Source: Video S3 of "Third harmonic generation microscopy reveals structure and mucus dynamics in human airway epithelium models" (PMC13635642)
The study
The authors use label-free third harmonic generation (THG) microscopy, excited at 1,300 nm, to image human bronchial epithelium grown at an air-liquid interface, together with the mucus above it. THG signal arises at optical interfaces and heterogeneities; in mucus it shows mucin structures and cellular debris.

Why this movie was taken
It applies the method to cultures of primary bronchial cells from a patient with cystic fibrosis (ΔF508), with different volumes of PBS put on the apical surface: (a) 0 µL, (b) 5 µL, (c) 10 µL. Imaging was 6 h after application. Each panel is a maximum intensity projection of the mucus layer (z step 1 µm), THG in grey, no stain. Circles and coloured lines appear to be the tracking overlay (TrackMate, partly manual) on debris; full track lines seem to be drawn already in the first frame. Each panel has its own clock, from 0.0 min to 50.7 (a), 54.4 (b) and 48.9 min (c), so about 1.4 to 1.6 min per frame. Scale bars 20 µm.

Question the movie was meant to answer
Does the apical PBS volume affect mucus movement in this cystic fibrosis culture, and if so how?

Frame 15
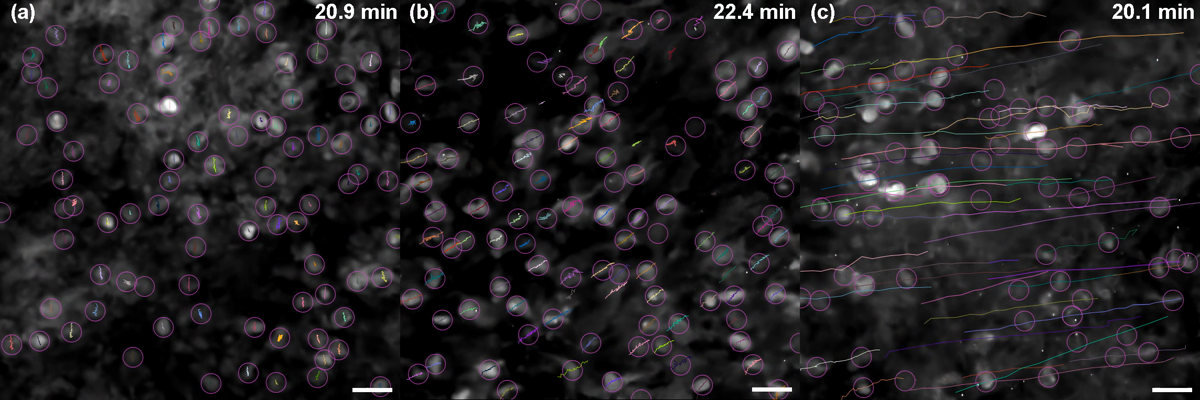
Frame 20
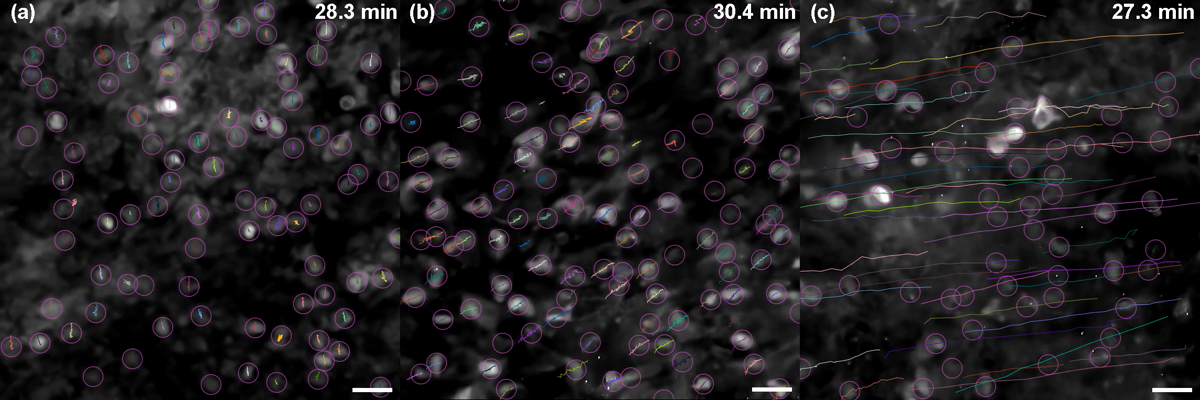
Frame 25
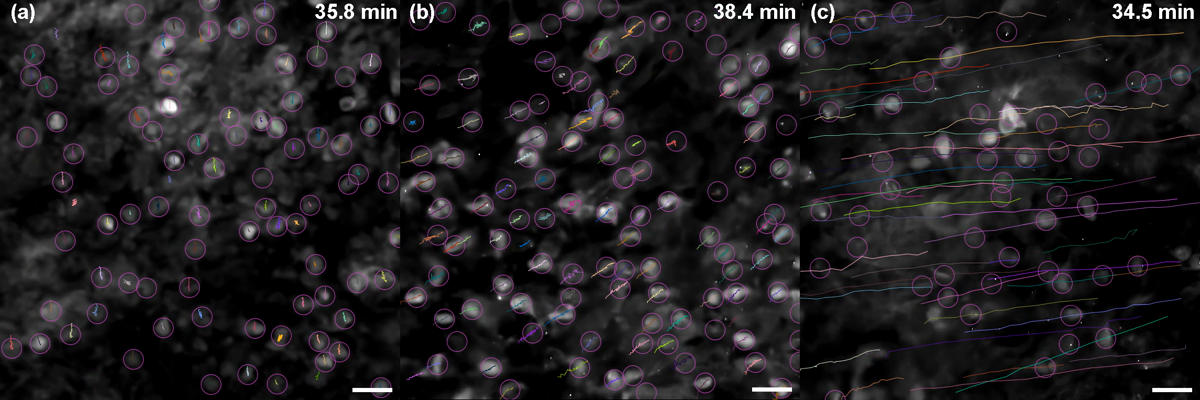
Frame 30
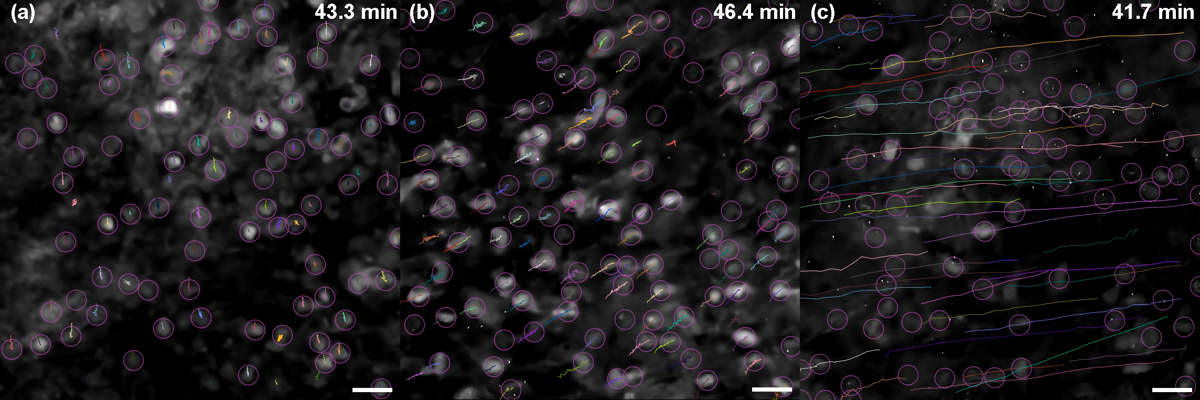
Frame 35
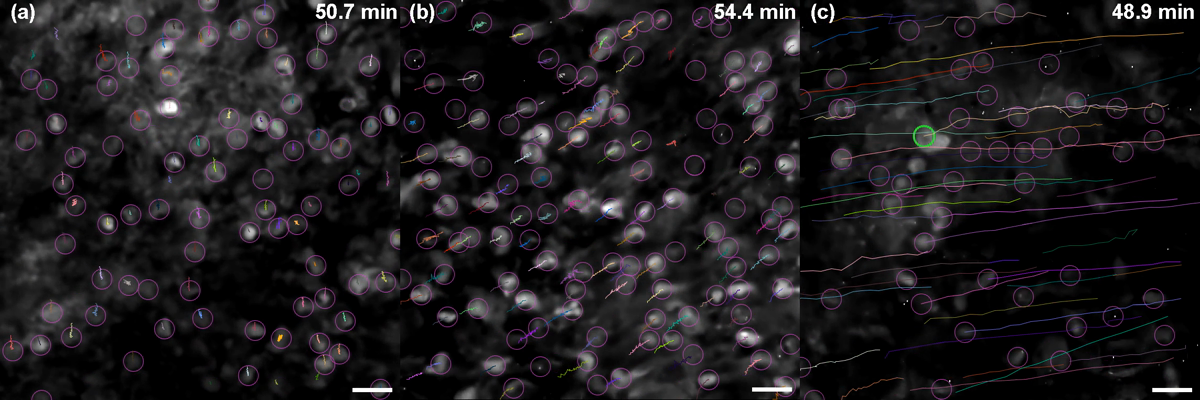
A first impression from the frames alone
A wisp points upstream from a lagging ring-like body as it speeds up, then the ring outline is lost. Seen: this body moves at about half the bulk speed for most of the movie. In about frames 23-25 a bright wisp extends from its upstream side while its steps lengthen, by eye from about 2 to 3 µm/min. By frames 27-28 the sharp ring and wisp have faded to a diffuse patch, and the higher speed persists while the bulk slows slightly. Inference: a slow body dragged only by faster gel should have its loose wisps swept downstream. An upstream wisp fits a strand still attached to slower material, stretching and then yielding without a sudden jump. That would be ductile failure of a mucus tether rather than elastic recoil. Alternatives are depth change, tilt, or overlap with the slow neighbour.

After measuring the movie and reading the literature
Passing mucus wisp, not a stretching tether
In one cystic fibrosis airway culture given 10 µL of saline, a thread that seems to trail from one slow ring-shaped piece of debris is mostly other mucus overtaking it at the normal flow speed, so this movie gives no good evidence of a mucus tether stretching and giving way.

First, the limits: this is one ring in one panel of one culture, without depth data, and the decisive test of attachment needs z-stacks that were not accessible. The paper's Figure 4 could not be opened.

The first reader saw a slow ring-like body in the 10 µL cystic fibrosis panel apparently grow an upstream wisp, speed up and lose its outline, and proposed a mucus tether stretching and yielding.

Part of this is real. The ring moves at about 2.3 µm/min while surrounding mucus moves at 3.6-4.3. Its speed rises gradually to about 3.2 in frames 25-29. Lasting higher speed is not established: from frame 26 it merges in projection with a still slower neighbour, and later speeds depend on which lobe is followed. Bulk flow does not slow as this happens; it is about a tenth higher, one step of that measurement.

The wisp is two things. A spur on the upstream side is there from early frames and does not lengthen; between frames 20 and 28 it closes on the ring by about 3 µm. An upper wisp moves near bulk speed, 3.7-4.3 µm/min, well above what shuffled frames give. It starts over 25 pixels upstream, is level with the ring near frame 26 and is downstream by frame 29. A strand holding the ring to slower material should not overtake it. Brief contact at the ring's apex at frames 21-24 cannot be excluded.

Fading does not mark failure either. The same ring faded at frames 15-17 and sharpened again without a comparable speed change, and the panel mean falls fourfold.

The best reading is overlap of objects moving at different speeds, probably at different heights. The height part is inferred: the paper describes slower mucus near the cilia in a healthy culture, but my profile of its side view is noisy and not monotonic. The cause of the acceleration is untested. It begins before the merge, coincides with the wisp passing, exceeds the bulk rise, and lies just above the 95th percentile of 205 overlapping control tracks, so something small did happen to the ring; a tether is simply not what the visible wisp shows.

The paper's text does not discuss this body. Anchored, recoiling strands are known in cystic fibrosis pigs and slow, uneven bundles in piglets. What remains is a caution: in projections, test apparent attachment by speed before reading it as mechanics.

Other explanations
The causes of the acceleration below are not exclusive.
1) Mucus tether stretching and yielding (first reader): about 4%. For: slow body, gradual speed-up without a jump, speed change just outside the control range. Against: the visible wisp overtakes the ring, and the spur shortens slightly rather than stretches. An unseen strand cannot be excluded.
2) Ring rises into a faster layer: about 35% as main cause of the acceleration. For: the paper reports slower transport near the periciliary layer in a healthy culture; in mmc3 median absolute displacement is 5 px per frame at row 110 and 1-2 px at rows 130-150. Against: row 170 gives 3 px and the near-surface values are noisy, so the profile is not clean; no z data in this panel.
3) The passing wisp or gel grips and drags the ring: about 15%. For: timing, and possible contact at frames 21-24. Against: the wisp keeps roughly bulk speed and passes on.
4) Tracking bias from merging: about 30% as main source of the frame 27-31 steps. For: the neighbour's track jumps 16 px at frames 26-27. Against: acceleration begins before the merge in three features.

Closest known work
Nearest: PMC13635642 (source, opened): same movie; height-dependent mucus speed in a healthy culture could explain lagging bodies; no individual event described. After that, nothing of biological novelty is left, only the caution that apparent attachment in a projection must be tested by speed.
PMC9060506 (opened at passages): in CF pigs, mucus strands anchored at gland ducts recoil abruptly after saline, and a reducing agent frees them. Same: CF, saline, held-back transport. Differs: attachment at ducts and retrograde recoil; ALI cultures have no submucosal glands (established knowledge); no anchor or recoil seen here.
PMC5596833 (opened at passages): piglet mucus bundles move slower (0.3 vs about 1 mm/min) and unevenly, proposed to be anchored by goblet-cell MUC5AC. Same: slow bodies beside faster flow. Differs: bundles, not debris.
PMC13345036 (preprint, opened at passages): large particles lag and move when captured by strands. Like rival 3; differs in scale and tissue.
PMC10661087 (abstract only): strands sticking to MUC5AC threads.

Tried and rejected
Tether stretching: not supported by wisp speed and spur extent. Permanent ring loss: not supported; it faded and recovered once before, while recovery after frame 30 is confounded by merging. My earlier statement that the spur moves rigidly compared different frame ranges; over the same frames it closes by about 3 µm. Step speeds from TrackMate circles alone are too jittery (-0.6 to -4.7 µm/min). Thresholded apex length jumps to 11-13 µm at frames 21-23 and 17 at frame 27; I attribute this to the passing wisp or neighbours joining the mask, but brief contact would look the same. Bulk medians come from whole-pixel shifts of about 0.36 µm/min, so the bulk rise is one step. One run gave no output. The mmc3 depth profile is not monotonic.

